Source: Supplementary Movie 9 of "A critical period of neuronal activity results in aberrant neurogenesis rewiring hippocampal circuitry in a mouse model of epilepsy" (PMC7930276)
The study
The authors use retroviruses to label and manipulate adult-born granule cells in the mouse dentate gyrus, and ask what activity in these young neurons does in the pilocarpine model of temporal lobe epilepsy.

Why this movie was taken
It belongs to a test of whether a chemogenetic receptor can alter calcium in young granule cells. Mice were co-injected with retroviruses for GCaMP6f (green calcium sensor, brighter when calcium rises) and the inhibitory receptor hM4Di-mCherry (mCherry not visible here), then given pilocarpine to induce status epilepticus. About 2 weeks later, live hippocampal slices were imaged by widefield microscopy at room temperature: baseline, then bath-applied CNO (10 µM, the hM4Di ligand), then washout with fresh artificial cerebrospinal fluid. This movie is the washout step. Single green panel, no labels, clock or scale bar. The methods give 2 frames per s and 60 s of washout; the file has 60 frames, so its real frame interval is uncertain. Not every green cell necessarily carries hM4Di.

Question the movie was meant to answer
Does GCaMP6f signal in these cells change while CNO is washed out, and if so, in which cells and how?

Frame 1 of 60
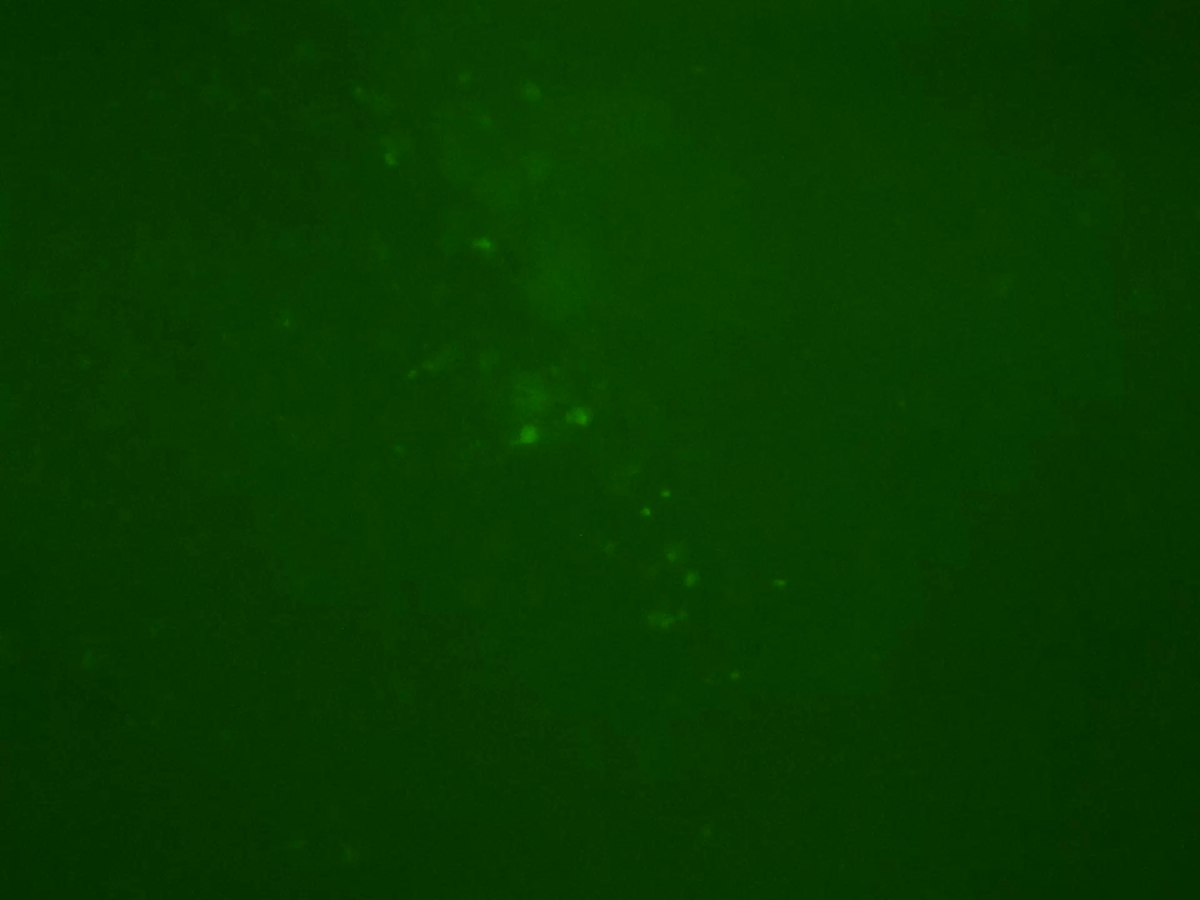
The labelled cells are young granule cells, born in the adult dentate gyrus and marked because retrovirus integrates only in dividing progenitors. That explains why only a few dozen cells or fewer report here, scattered along an oblique band that probably follows the granule cell layer and its inner edge. In other work, granule cells of this age have high input resistance (PMC2670498) and are easily depolarized, sometimes even by GABA. Depolarization opens voltage-gated calcium channels, and the calcium that enters brightens GCaMP6f. CNO-bound hM4Di opposes this through Gi/o: in mature neurons Gβγ opens GIRK potassium channels and restrains calcium channels. In immature neurons the first route can be missing; in neonatal CA1 hM4Di acted by silencing transmitter release, without hyperpolarizing the soma (PMC11489827), so the route in these cells is uncertain. Washout asks whether calcium activity returns as the ligand leaves. Recovery could lag, since in cultured cortical neurons the depression outlasted CNO (PMC9336219).

At the start, most cells carry a dim signal, consistent with low calcium under lingering CNO. Two neighbouring somata are brightest, one with a short process, while smaller, fainter cells lie further along the band; hazy patches are probably cells deeper in the slice. One frame cannot separate high calcium from strong sensor expression or poor health, nor show which cells carry hM4Di. Only change within each cell will tell.

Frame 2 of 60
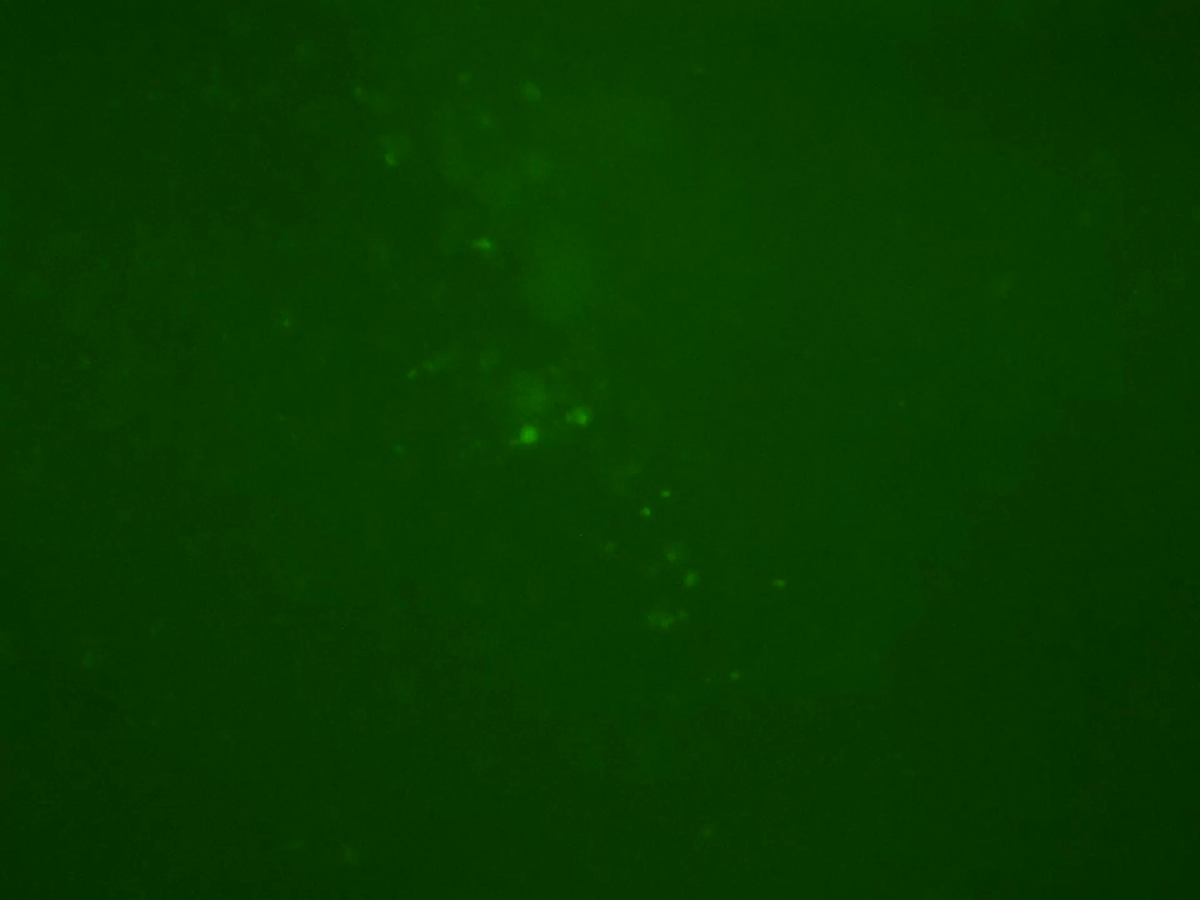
One young granule cell already changes its calcium over this single interval: the brighter soma of the neighbouring pair gains nearly a fifth in GCaMP6f signal above its surroundings, with its short process slightly stronger too. Its partner, the elongated cell and the small faint cells stay within a few percent, so illumination or focus does not easily explain it. A few spikes opening voltage-gated calcium channels would produce a rise this fast, though one step cannot separate spiking from another source of calcium.

The other cells are quiet. If frames are 0.5 to 1 s apart, a strong burst in them would probably have shown, because GCaMP6f rises within a fraction of a second and decays more slowly at room temperature; single spikes could pass undetected in widefield. That quiet fits residual hM4Di inhibition, but equally the naturally sparse firing of granule cells. The brighter soma's rise this early, with little CNO yet cleared, hints that this cell may not be under hM4Di control.

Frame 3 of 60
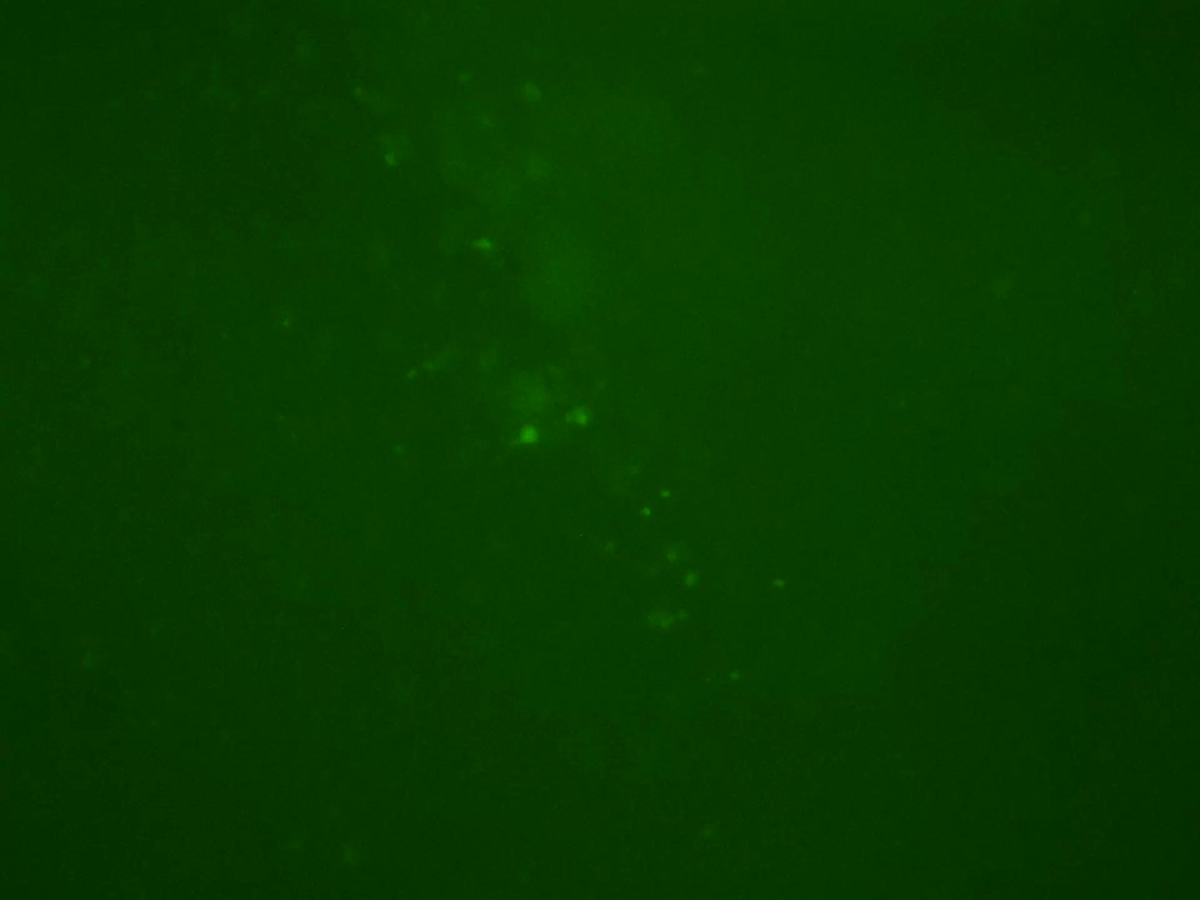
The young granule cells add no new calcium event in this second interval. The brighter soma of the pair keeps almost all of the rise it made at frame 2, slipping only slightly, while its partner, the elongated cell and the small cells further along the band hold their GCaMP6f signal. No group of cells brightens together, so there is no sign yet of synchronous, network-driven firing returning as CNO leaves.

The brighter soma's persistence means either that firing continued through this interval or that calcium is being cleared slowly; two frames cannot say which. Its partner's steadiness is better evidence of a standing signal, from raised resting calcium or abundant sensor. The quiet of the other cells does not show that hM4Di is holding them silent: CNO has probably barely begun to clear from the tissue, and cells without the receptor could look just as quiet.

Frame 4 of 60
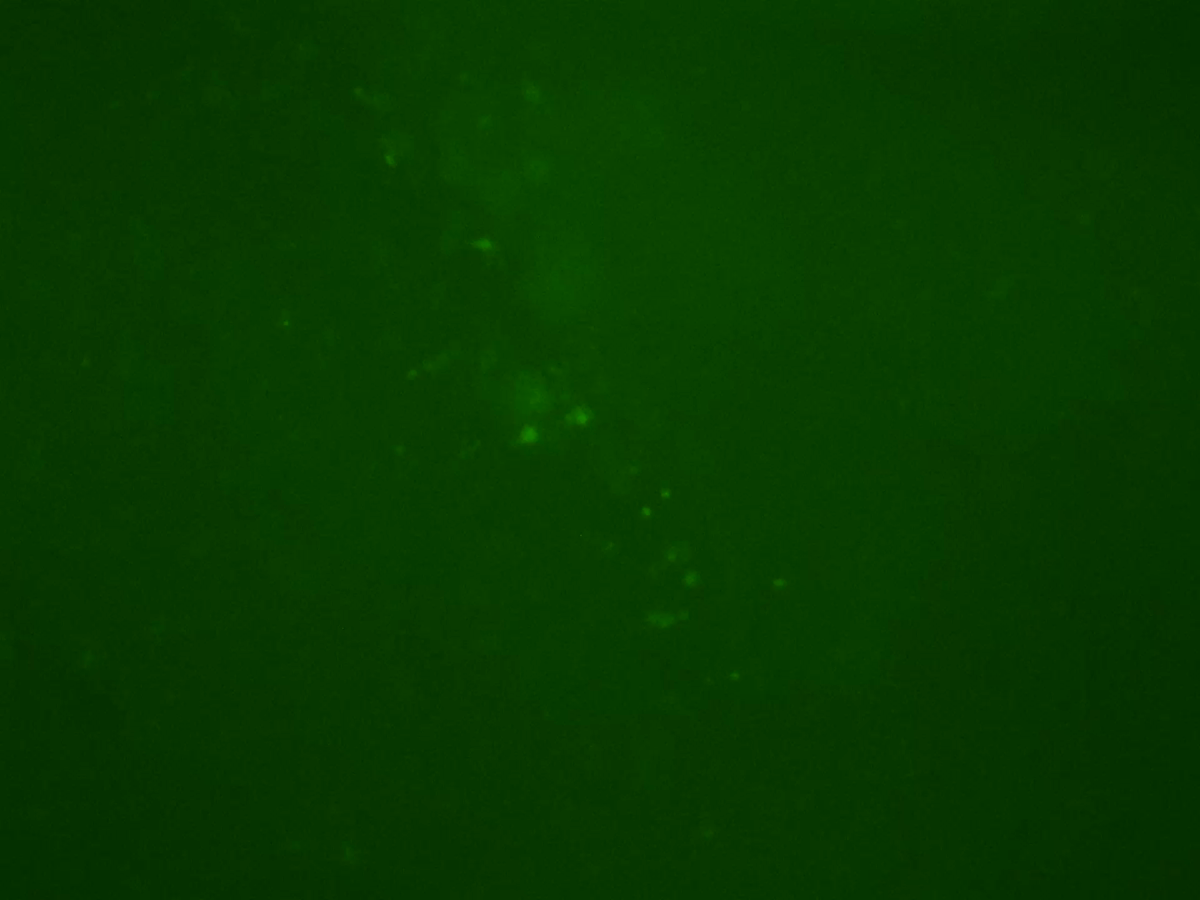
The brighter soma of the pair loses calcium: its GCaMP6f signal above the surroundings drops by about a quarter within one frame, and its short process fades with it. Its partner lies close beside it and does not dim, nor do the elongated cell or most small cells, so a focus shift is unlikely. Set against the rise at frame 2, this looks like the end of a small calcium elevation, with calcium pumped and exchanged out of the cytosol once spiking pauses. A fall this quick also means that part of this cell's brightness is live calcium and not only abundant sensor.

A very faint streak is now discernible near the brighter soma. It may be a thin neurite, but faint texture changes across the slice at this frame, so dendritic calcium entry cannot be claimed. The remaining cells show no event, and nothing yet suggests that excitability is recovering across the population as CNO leaves.

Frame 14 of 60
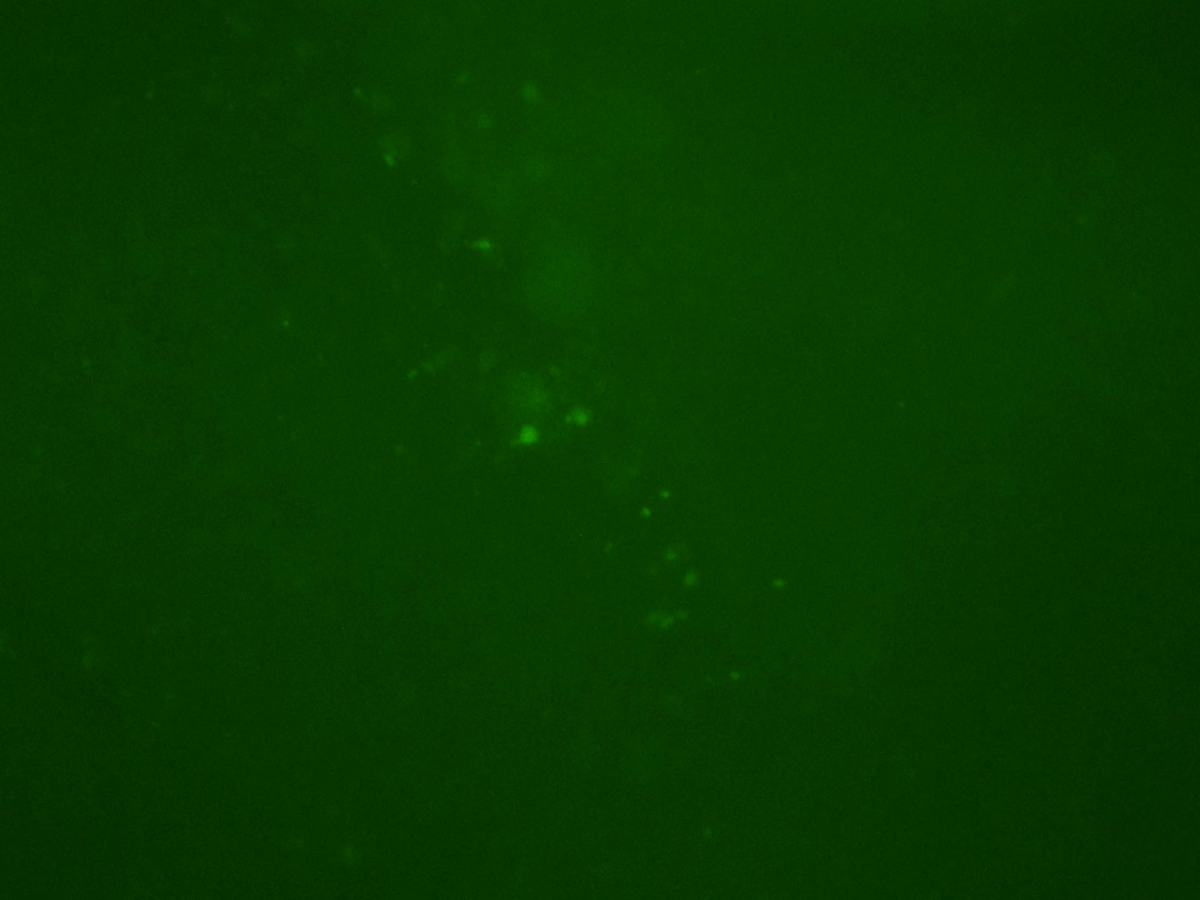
One young granule cell is active while its neighbours rest: the brighter soma of the pair repeatedly loses and regains calcium over these ten frames. It recovers at frame 5, dips at 6, recovers at 7, fades steadily to little more than half by 10, then regains its full GCaMP6f signal in a single frame at 11 and stays high through 14. Its short process rises and falls with the soma, while the partner lying close beside it varies by only a few percent, so focus or lamp changes do not explain it. An abrupt rise and a fade over several frames is the shape expected when spikes or short bursts admit calcium and the cell then clears it; intrinsic calcium oscillation is possible too. The high stretch from 11 to 14 probably means that firing came often enough to keep calcium topped up.

The partner, the elongated cell and the small cells further along the band show no transient, so nothing suggests a shared, network-driven rise. Activity this early probably means that this cell was escaping hM4Di inhibition, or lacks the receptor, more than that CNO has already cleared. Residual inhibition, sparse natural firing and missing receptor all still fit the other cells' silence.

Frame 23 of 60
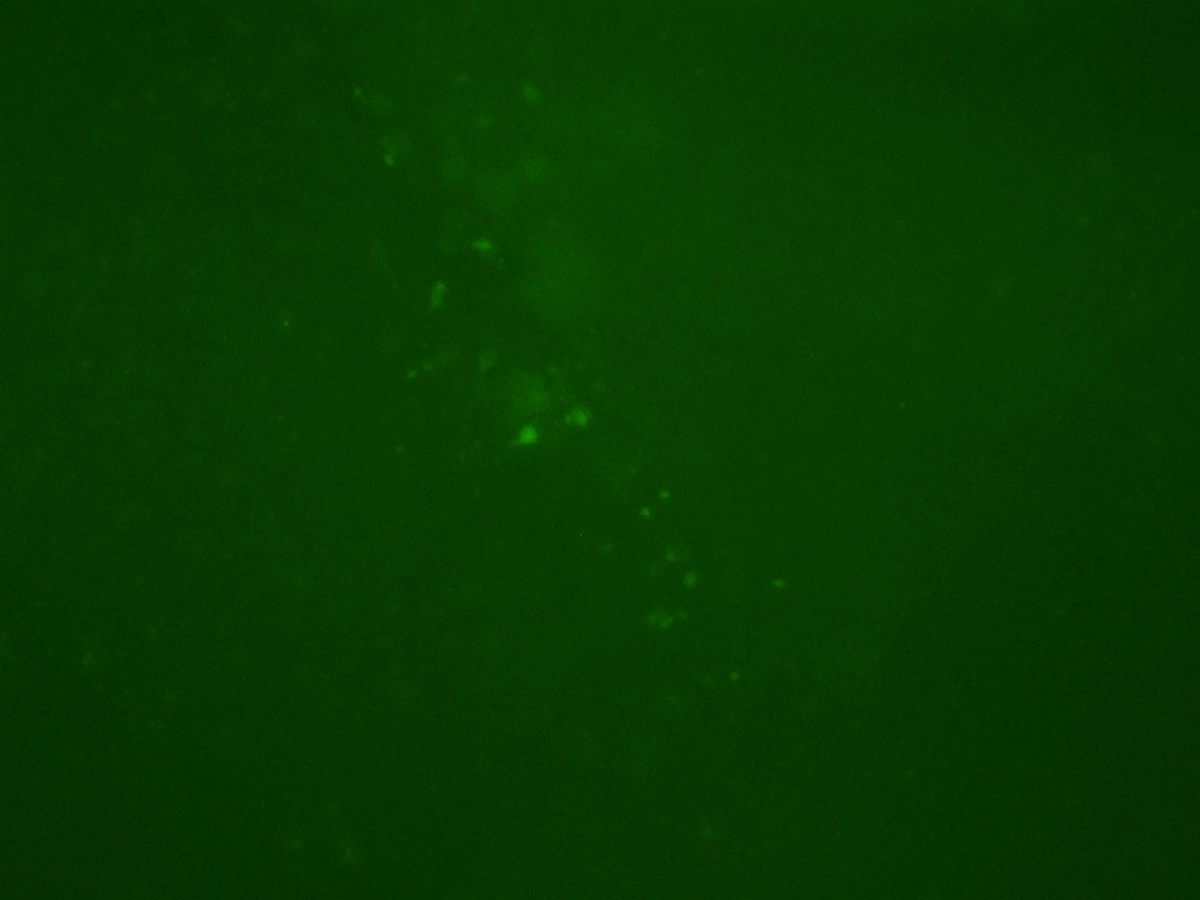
A previously dark young granule cell has just fired a calcium transient, the first large one of the washout. Lying between the elongated cell and the bright pair, it was almost undetectable through frame 20, appeared at 21, peaked at 22 and has already lost half its gain now. Its whole soma and a thin process lit in place while neighbours stayed in focus, so this is not a focus shift. A rise over two frames with quick decay fits a brief spike burst opening voltage-gated calcium channels.

As it fades, a second cell, the faint one beside the hazy patch, brightens by about half at frame 23, well beyond its own fluctuation. This is a weaker calcium event, one frame after the first cell's peak; a shared input is possible, but a single pairing could be chance.

The brighter soma of the pair keeps cycling, dipping at 16 and 21 and recovering each time, while its partner stays steady. Resting brightness is evidently a poor guide to activity: cells with low calcium can be nearly invisible between bursts. The new firing may reflect waning hM4Di inhibition, or cells lacking the receptor.

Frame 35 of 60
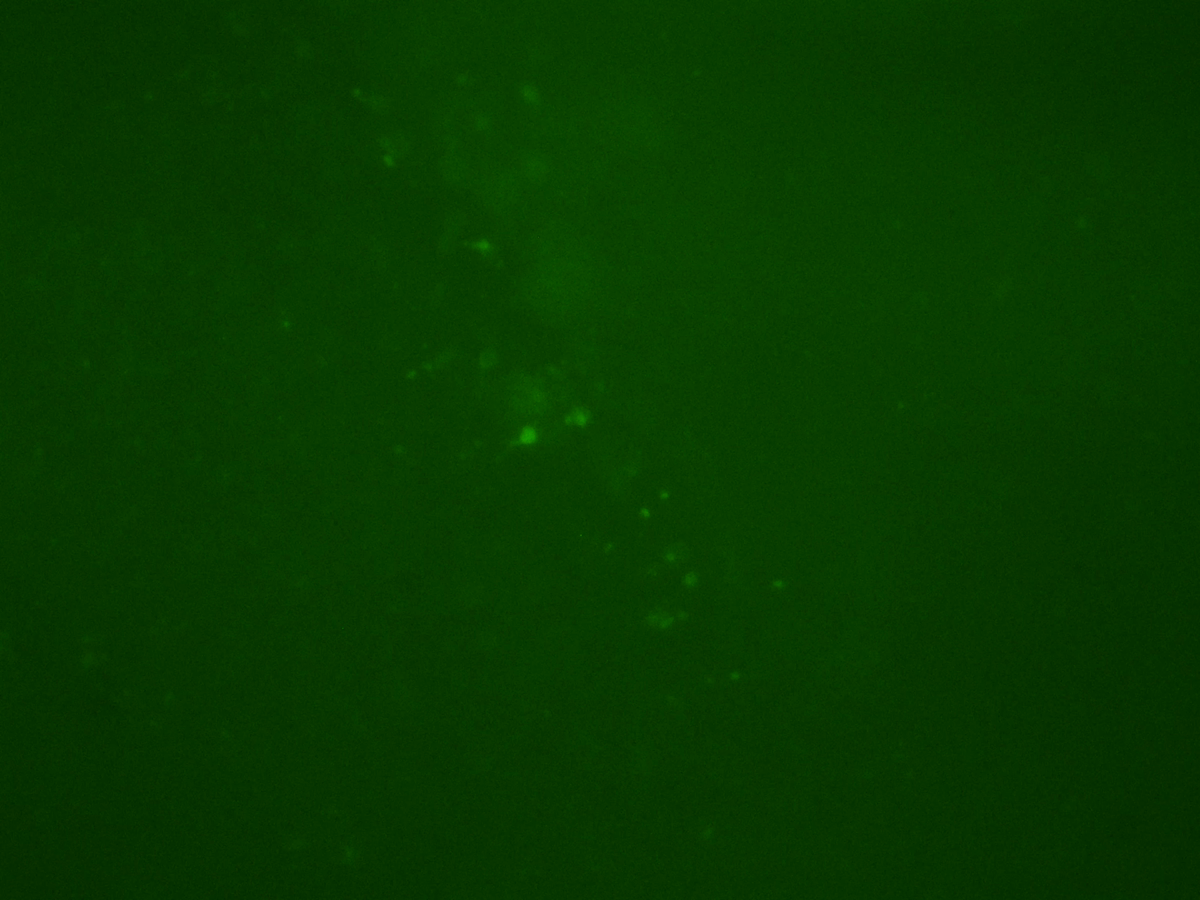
The young granule cell that fired has cleared its calcium: its gain roughly halves with each frame after the peak at first, and its soma and process are close to background by about frame 28. Recovery within some six frames, about 3 to 6 s, fits a brief spike burst followed by pumping and exchange of calcium out of the cytosol and into stores, with room temperature slowing both clearance and sensor decay. Full recovery also argues against injury, where calcium would probably stay high.

The faint cell beside the hazy patch is active in its own right. After its rise at frame 23 it falls back, rises again at 25, settles, then rises once more at 35, each time by about half its resting signal. Small, separated events like these fit one or a few spikes.

The brighter soma of the pair continues to swing, low at 25 and again at 27 to 28 and at its highest by 35, with its partner and the elongated cell level. So three labelled cells show calcium activity, each on its own schedule, and no shared rise joins them. That they can fire during washout does not show that losing CNO released them; sparsely active cells without hM4Di would look the same.

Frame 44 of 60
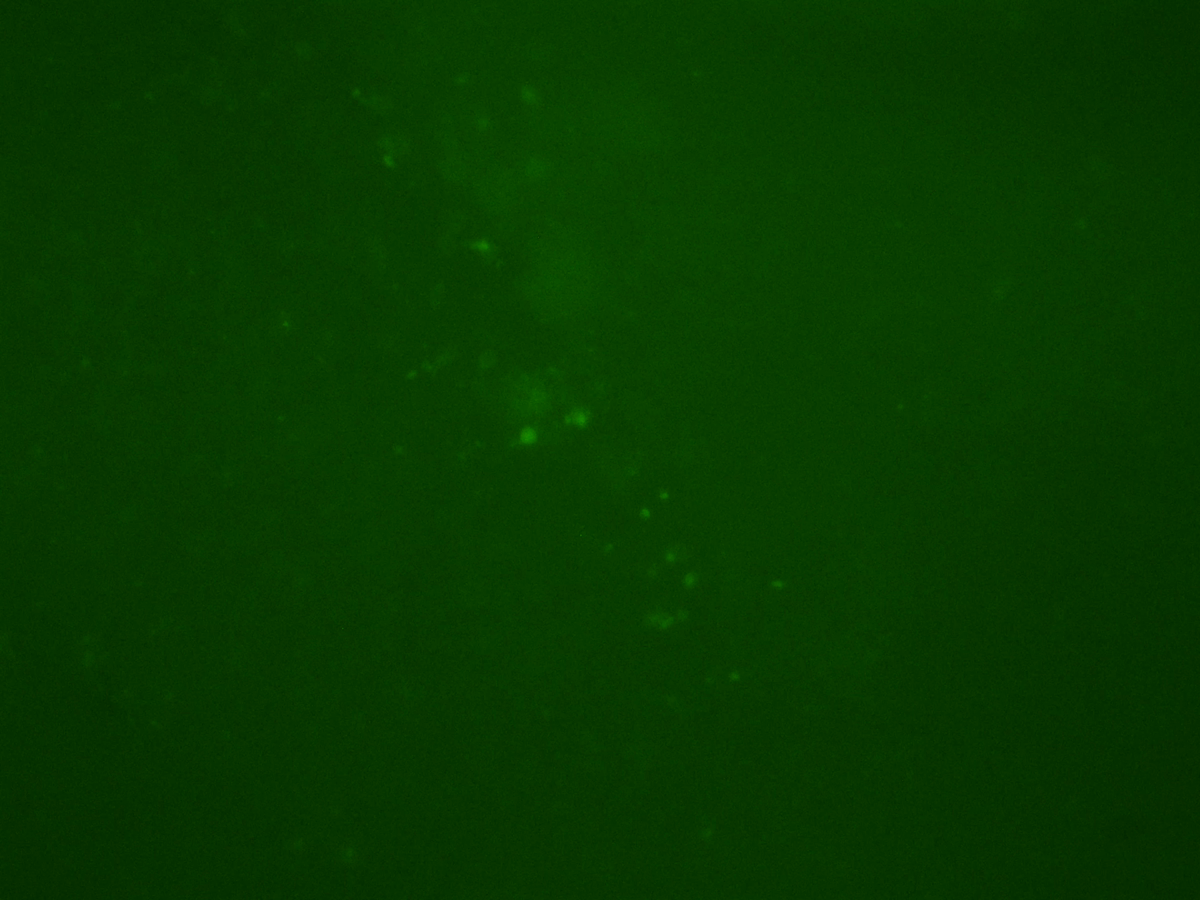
A young granule cell has fired again: between the elongated cell and the bright pair, the same soma and thin process that lit first are dark at frame 39, peak at 40, remain lit at 41 and are near rest by 43. The gain is about 40% of the first event's, so probably fewer spikes drove it. Two transients 18 frames apart, about 9 to 18 s, with calcium returning to baseline each time, suggest intermittent bursting rather than a steady climb as CNO leaves.

The faint cell beside the hazy patch also has two events, at 37 and more strongly at 41, again one frame after the first cell's peak. The repeat makes a shared input more worth considering, but its event at 37 came alone, so the two cells are not locked together.

The brighter soma of the pair loses about half its signal from 35 to 38, briefly dimmer than its partner, then regains most of it in one frame at 39. That slow fall and abrupt return fit a pause in firing while calcium clears, then renewed spiking. The partner, the elongated cell and the small cells stay level, so there is no network-wide recruitment. Waning hM4Di inhibition or a lack of receptor would both fit.

